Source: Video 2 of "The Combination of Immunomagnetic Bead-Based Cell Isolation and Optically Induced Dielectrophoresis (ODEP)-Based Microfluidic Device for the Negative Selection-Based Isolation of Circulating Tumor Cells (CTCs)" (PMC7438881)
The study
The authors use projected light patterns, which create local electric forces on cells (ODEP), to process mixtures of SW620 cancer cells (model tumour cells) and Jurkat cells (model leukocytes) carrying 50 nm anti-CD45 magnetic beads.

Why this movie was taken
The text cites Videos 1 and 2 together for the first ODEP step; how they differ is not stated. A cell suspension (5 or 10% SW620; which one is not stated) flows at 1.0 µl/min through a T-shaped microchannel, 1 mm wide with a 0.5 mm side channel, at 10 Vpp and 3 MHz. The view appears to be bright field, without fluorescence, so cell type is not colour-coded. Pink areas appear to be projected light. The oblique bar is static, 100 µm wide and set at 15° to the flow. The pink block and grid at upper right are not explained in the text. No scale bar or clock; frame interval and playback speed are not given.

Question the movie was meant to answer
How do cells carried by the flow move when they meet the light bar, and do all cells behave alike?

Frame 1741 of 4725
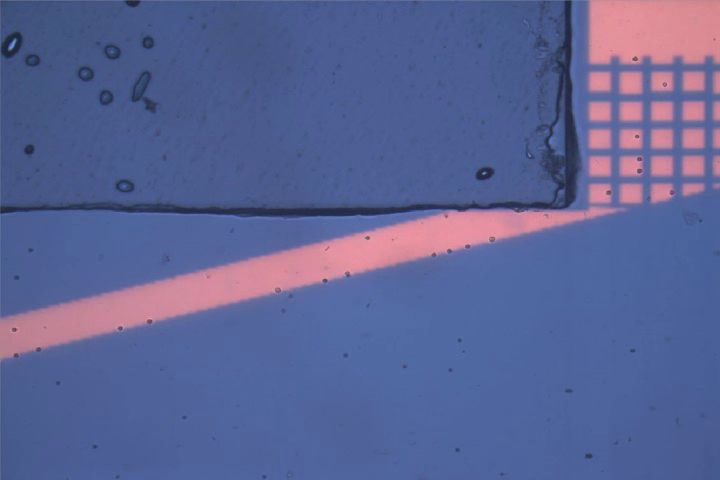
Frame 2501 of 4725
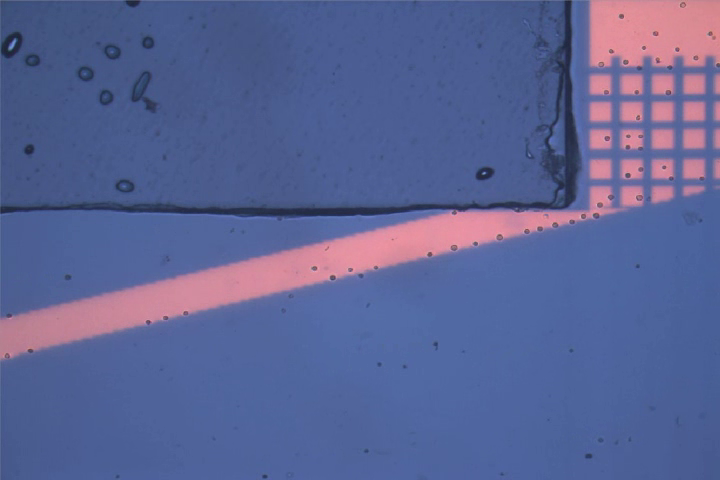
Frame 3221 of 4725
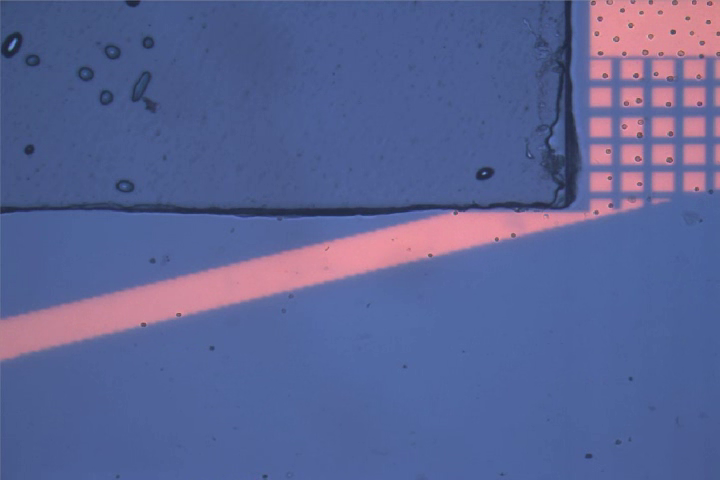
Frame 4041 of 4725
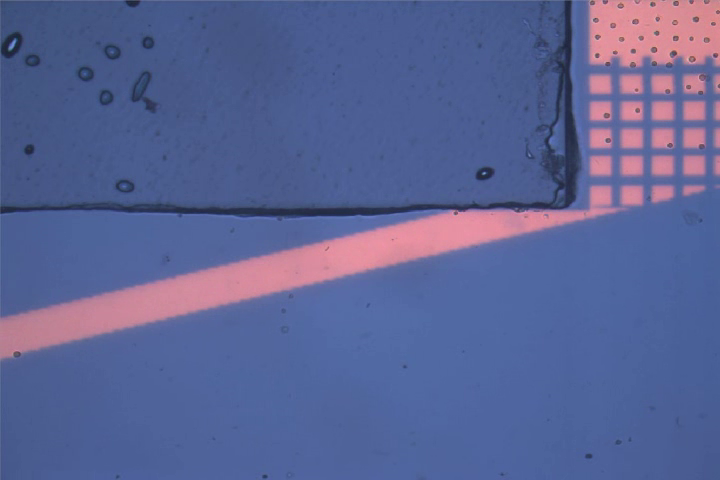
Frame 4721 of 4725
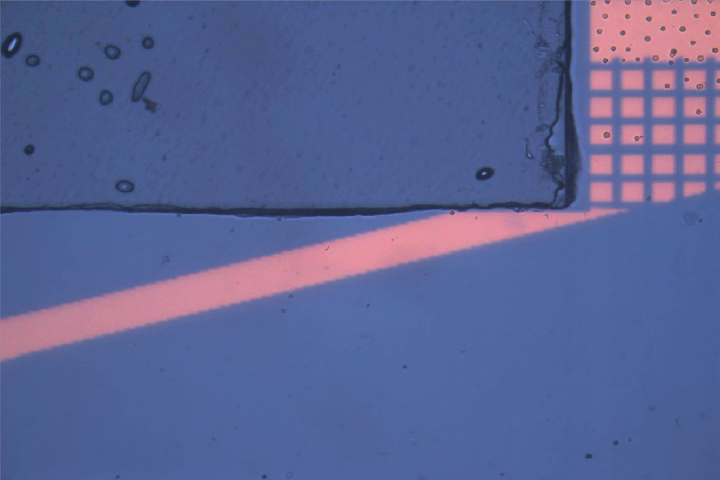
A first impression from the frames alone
Stored cells spread almost as evenly as geometry allows, and spacing follows density. Seen: about nine, then nearly thirty, then about 35 cells occupy the visible block, with neighbours finally about 40 µm apart. Inference from bar-calibrated size: the visible block is roughly 350 by 160 µm. For 35 cells, random placement would give mean nearest-neighbour distances near 20 µm, while a perfect hexagonal array would give about 43 µm. The measured 40 µm is therefore close to maximal ordering, and is probably set by density rather than being a fixed interaction length. The cells behave like a soft repulsive layer filling its space. Repulsion might also be what moves cells inward from the border through light with little gradient of its own. Like-polarized particles repelling in a plane is known from other work; its role here is inferred.

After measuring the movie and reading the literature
Cells parked in light keep their distance
In one movie, 75 of 78 tracked cells held under a lit patch were never seen within two cell widths of another tracked cell, best explained by the known repulsion between similarly polarised cells, though the field was never seen switched off to prove it.

Cells guided along a light bar are carried by a moving grid into a fixed lit patch and stored. The first reader thought they repel one another and fill the patch almost as evenly as possible. The decisive tests, field off and voltage steps, are not in the movies, so what follows establishes spacing and avoidance, not their physical cause.

The even spacing is real in this one movie. Late on, with 24-29 cells visible, neighbours sit 38-41 µm apart; random placement gives 22-24 µm, and random cells that merely cannot overlap about 25. Cells are about 14 µm wide. Of 78 tracked cells, 75 never came within 25 µm of another tracked cell. This is not missed detection: of 161 test pairs planted 18-25 µm apart, all were found, although touching pairs below about 13 µm would be merged, and one apparently stuck pair is visible. Nor is it delivery: pairing each path with others at different times restores close encounters. Of 65 pairs seen at 25-36 µm late on, 59 then moved apart, against 135 of 237 at 45-60 µm; part of this is regression from close distances.

Several measurements went against the first reading. Six-fold order barely exceeds random, and ideal repulsive packing here would reach about 49 µm, so the layer resembles a liquid. Spacing shrinks from 58 to 39 µm as cells accumulate, but more slowly than space filling would give, since early cells bunch near the entry. Cell velocity late on does not follow neighbour forces. Tracks with no neighbour within 70 µm still moved inward in 5 of 6 cases, and 11 of 13 at 55-70 µm, so repulsion seems unnecessary for that motion; the count is small. Other movies do not clearly repeat it: Video 3 is suggestive in 3 of 8 frames, and Video 1 is unresolved. The unlit channel gave too few pairs, with some depletion there too, so a need for light is not shown.

The likeliest cause is repulsion between similarly polarised cells: voltage between two plates, very low-conductivity medium, and both cell types drawn to light. Flow around each cell remains possible. Given the paper's 17-26% purity at this stage, most stored cells are probably bead-bound Jurkat cells, not cancer cells.

The paper pictures the dotted patch (Fig. 5A) without discussing spacing in the passages and figures opened. A simulation already predicts an equidistant pattern in this geometry, and optoelectronic-tweezers experiments show the repulsion. What is left as new is the measured spacing of cells in a patch being fed and drained.

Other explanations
1. Delivery columns or timing: about 3%. Exclusion vanishes when tracks are time-shifted; late positions do not lock to the 73 µm grid period (R <= 0.13). Against this dismissal: some harmonics are higher (half period 0.24, third 0.44 in the top row, few cells).
2. Contact exclusion: under 2%. Non-overlapping 14 µm cells give NN about 25, not 40.
3. Flow around each cell (AC electrokinetic): about 8-10%; also gives repulsion and is not separable here.
4. Merged detections: explain none of the gap at 18-25 µm, where the detector finds 161 of 161 injected pairs, but could hide touching pairs. Visual check of frames shows one.
5. Drift or light gradient as mover of cells inward: about 60%. In Video 1 cells crowd to the right of a mostly empty patch, though detection there is poor.
Light or field needed for the spacing: untested. Unlit main channel has 0 pairs below 25 µm with 4-6 expected, too few, and 35-45 µm pairs are also depleted (9 vs 28), which goes against the effect being special to light; unlit is not field-free. Fig. 5C(I), unlit, shows some cells nearly touching, field state unstated.

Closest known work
Nearest: PMC6190311 (opened). Simulation: similar particles in a plane perpendicular to an AC field always repel, and in a bounded region form a uniform equidistant pattern nearly independent of starting positions. Same geometry and outcome; differs in simulated spheres, fixed number, no light, flow or cells.
PMC12245005 (opened): optoelectronic tweezers experiments; particles under the same DEP type repel, including positive DEP, independent of zeta potential; used to push 293T cells. Same mechanism and device class; differs in driven microspheres, no stored cell layer in the passages read.
PMC4094478 (opened): cell-cell dipole forces shape MDA-MB-231 distributions, but as chains along the field near polynomial electrodes.
PMC8755840 (abstract opening only): repulsive dipole forces between droplets.
Left as new: distances and counts for cells stored in one lit patch that is continuously fed and drained.

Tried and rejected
Force-velocity correlation: null late, mixed early. Unlit-channel pair test: too few counts and mixed outcome. Video 1: cells span a few pixels, detection picks up grid edges, NN within random limits in all 6 frames. Video 3: NN above the random limit in 3 of 8 frames only; minimum gap 37-54 µm exceeds the random 97.5% limit of 31-37 µm, which was computed for three of the frames' settings, and anchored cells are present. First lone-cell drift count ignored cells in the grid; redone with them, leaving 6 tracks.

